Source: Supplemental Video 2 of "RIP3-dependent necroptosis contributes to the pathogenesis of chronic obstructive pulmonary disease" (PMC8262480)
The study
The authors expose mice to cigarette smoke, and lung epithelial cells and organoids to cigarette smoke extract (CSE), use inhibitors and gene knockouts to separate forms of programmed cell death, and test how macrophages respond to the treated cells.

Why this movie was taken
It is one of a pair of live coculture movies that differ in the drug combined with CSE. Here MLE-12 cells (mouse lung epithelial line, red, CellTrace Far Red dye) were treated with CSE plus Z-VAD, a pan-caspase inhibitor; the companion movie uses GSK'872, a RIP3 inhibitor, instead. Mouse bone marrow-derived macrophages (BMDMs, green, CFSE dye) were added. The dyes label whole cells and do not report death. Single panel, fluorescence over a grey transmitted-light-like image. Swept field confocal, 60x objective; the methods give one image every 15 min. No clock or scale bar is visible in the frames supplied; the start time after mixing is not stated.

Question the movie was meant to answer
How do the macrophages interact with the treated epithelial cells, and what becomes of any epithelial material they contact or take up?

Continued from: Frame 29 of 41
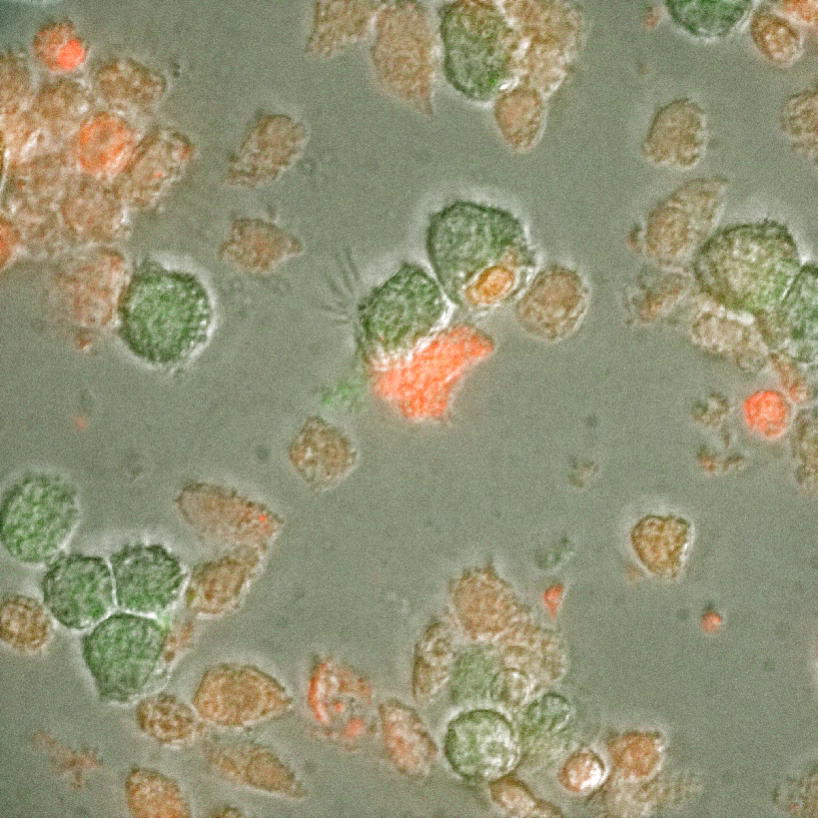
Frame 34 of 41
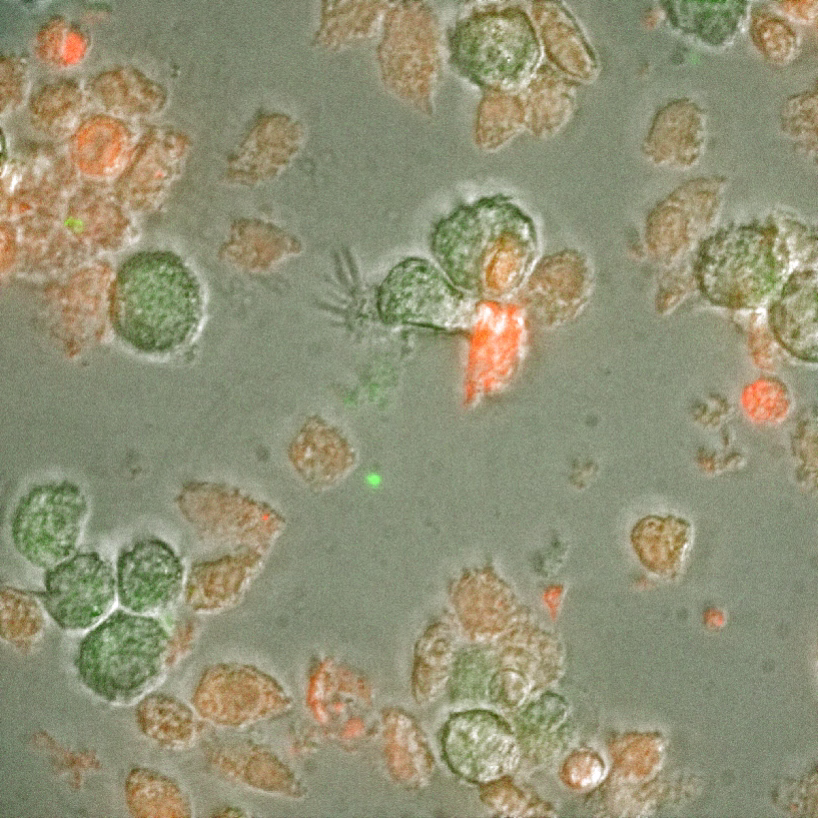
The first macrophage is dragging or following the tapered MLE-12 cell back toward the central macrophage, still without engulfing it. The target narrows from a sheet to a strip within about 30 min and swings along the macrophage's flank. Late in the interval it broadens and meets the central macrophage's lower pole. A CFSE-poor lobe of the first macrophage reaches to this contact, probably an actin-rich lamella that excludes organelles. It could be an early attempt at a cup, but it does not enclose the target.

The fan of fine processes stays in place as the macrophage's body moves away, which favours retraction fibres anchored to the substrate over exploratory filopodia.

The central macrophage's Far Red body lengthens, rounds and lengthens again at the same pole, so its compartment deforms with the cell. It keeps its reduced size overall. A faint Far Red tail extends from one end early in the interval, and the whole body is less sharply bounded at the end. Material leaving the compartment could look like this, but so could focus or tilt.

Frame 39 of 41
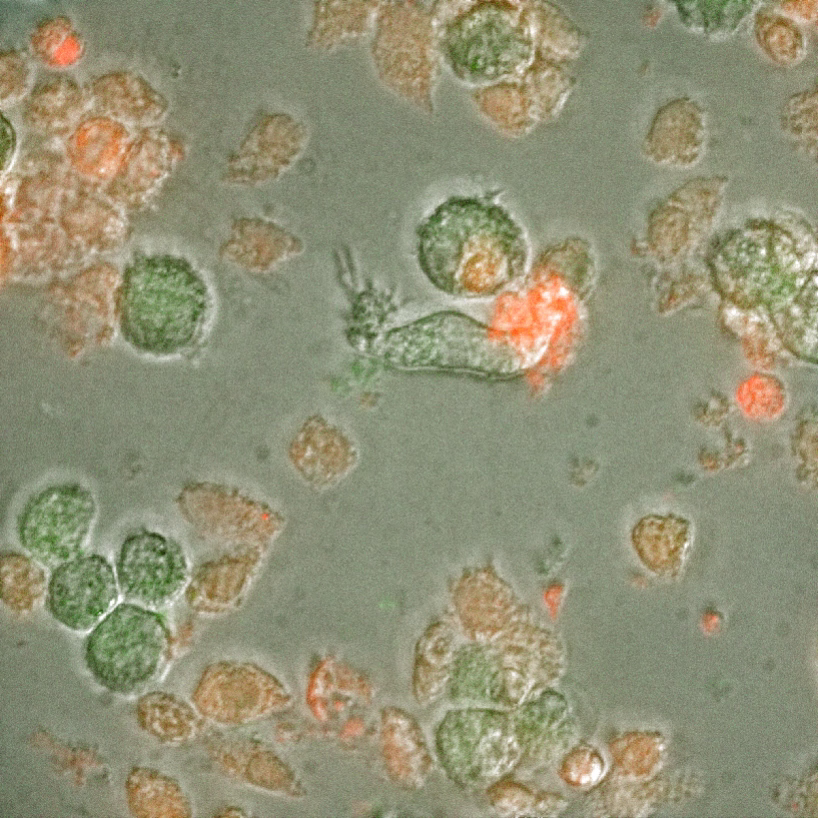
The first macrophage has polarised and is advancing into the tapered MLE-12 cell, its closest approach yet to wrapping it. The macrophage stretches from a compact oval into a long body, its pale, organelle-poor front meeting the target while a granular knob and a thinning set of probable retraction fibres anchor its rear. About 45 min in, a thin lobe runs along the target's upper border. Over the next 30 min that lobe gives way to a broad front whose curved edge crosses the Far Red signal, while the target shifts against its epithelial neighbour. This could be a partial, actin-driven cup, but Far Red material lies on both sides of the edge, so the macrophage may simply be crawling over or under it, as in earlier passages.

The central macrophage rounds up and comes clear of the first. Its Far Red body ends rounded but granular and uneven, with a less crisp rim than when it stood out as an oval. Early breakdown or a change of focus could explain this; digestion remains unproven.

In the lower cluster, a second macrophage begins to swell, its dark border thinning and breaking up, as if it too were losing membrane integrity.

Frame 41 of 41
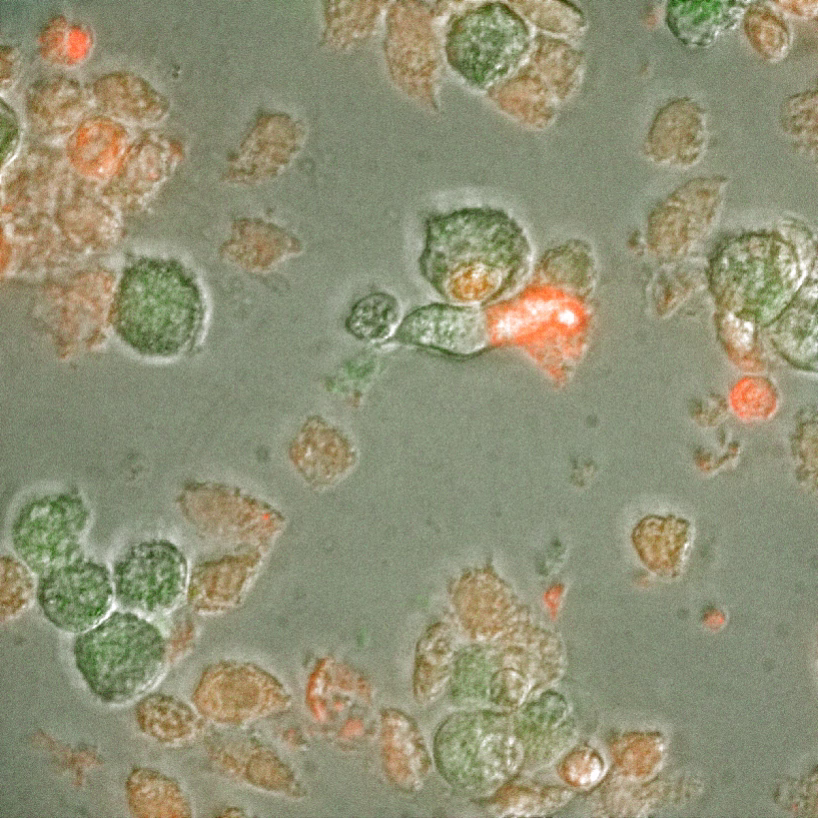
The first macrophage contracts at the end without visibly completing a meal. It barely changes for 15 min, then its body shortens, its rear knob rounds into a smooth sphere on a thin neck, and the fine processes disappear, as if the probable retraction fibres let go and actomyosin tension pulled in the rear. The curved front that crossed the target is gone. The target becomes a bright band in line with the macrophage, with a dimmer triangular flap below. The macrophage front could still lie over, under or partly around this band, but a folded target fits too. The exposed flap argues against full engulfment, so the partial cup remains unproven.

The central macrophage becomes angular and touches the first again. Its Far Red body flattens and stays granular. It is now more than a third smaller than when it first came clear of the target about 5 h earlier, and holds little more than half the signal, against a loss of about a tenth in free epithelial cells. Slow digestion is possible, but focus is not controlled, and covalently bound CellTrace can outlast breakdown.

The swelling macrophage in the lower cluster enlarges further and turns smooth and pale.

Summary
Macrophages test injured epithelium by adhesion, pull on it through actomyosin, and engulf it only if a cup can close around it. Here, MLE-12 cells treated with smoke extract and Z-VAD were mostly touched, tethered and deformed. At the start, the central macrophage already held a Far Red-rich mass. From 0 to 2 h, a neighbouring macrophage gripped one tapered epithelial cell by its tip while that cell swung and folded. From about 2 h the target spread beneath the central macrophage, then peeled away by 5 h, leaving a distinct Far Red body inside, first clearly edged at about 4.25 h. From then to 10 h the body shrank by more than a third and turned granular, but did not disappear. Meanwhile the first macrophage passed over or under the target (7 h), left probable retraction fibres, advanced on it (9.5 h), and contracted without visible engulfment (10 h). In the lower cluster one macrophage ballooned (4.5 h) and became a motionless ghost, and another swelled from about 8.75 h. Elsewhere, most candidate uptakes resolved as overlap.

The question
Partly answered. The macrophages make long, load-bearing but reversible contacts, and the followed target is never seen fully engulfed (frame 41 still shows an exposed flap). One macrophage most likely contains epithelial material (frames 18–41, clearest in 29–33). Its uptake was not filmed. The body loses nearly half its Far Red signal over the last 5 h while free epithelial cells lose about a tenth, which fits slow, partial digestion, although one confocal plane cannot exclude focus. In the companion movie, by contrast, one macrophage draws in a Far Red fragment and shows it as scattered granules within about 3 h; one cell in each movie is not a comparison of treatments. A Far Red speck rides with the first macrophage (frames 11–22) and could be a bite or surface debris. The movie does not establish impaired clearance: few cells are followed, and weakly labelled meals could be missed. Nor can it identify the death pathway. In other work, bone marrow-derived macrophages engulf necroptotic cells readily [PMC6796833], so the poor uptake here does not by itself point to necroptosis.

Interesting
1. The central macrophage's Far Red body shrinks and also loses total signal, so simple condensation is not enough. Digestion, loss of dye or movement out of focus remain. Moderate confidence in the shrinkage, low in the cause. Z-stacks with pH-sensitive epithelial dye and LAMP1 or LysoTracker would test maturation.

2. The first macrophage ends with a spherical rear knob on a thin neck. It could be a retracting uropod, a bleb, or a cytoplasmic fragment about to separate. The shape is clear, its identity uncertain. Membrane and nuclear labels with longer, faster filming, with and without myosin inhibition, would distinguish these.

3. Macrophages themselves seem to die. One balloons and leaves a faint, persistent outline around a still body; another swells late. Several macrophages in the companion movie do the same with the RIP3 inhibitor in place of Z-VAD, so Z-VAD need not be the cause; caspase inhibition alone spared bone marrow-derived macrophages in other work [PMC12749839]. Smoke extract carried over, illumination or the meal itself are alternatives. Fair confidence in lysis, none in cause. A viability dye, macrophages alone with each drug, and an unilluminated field would separate these.

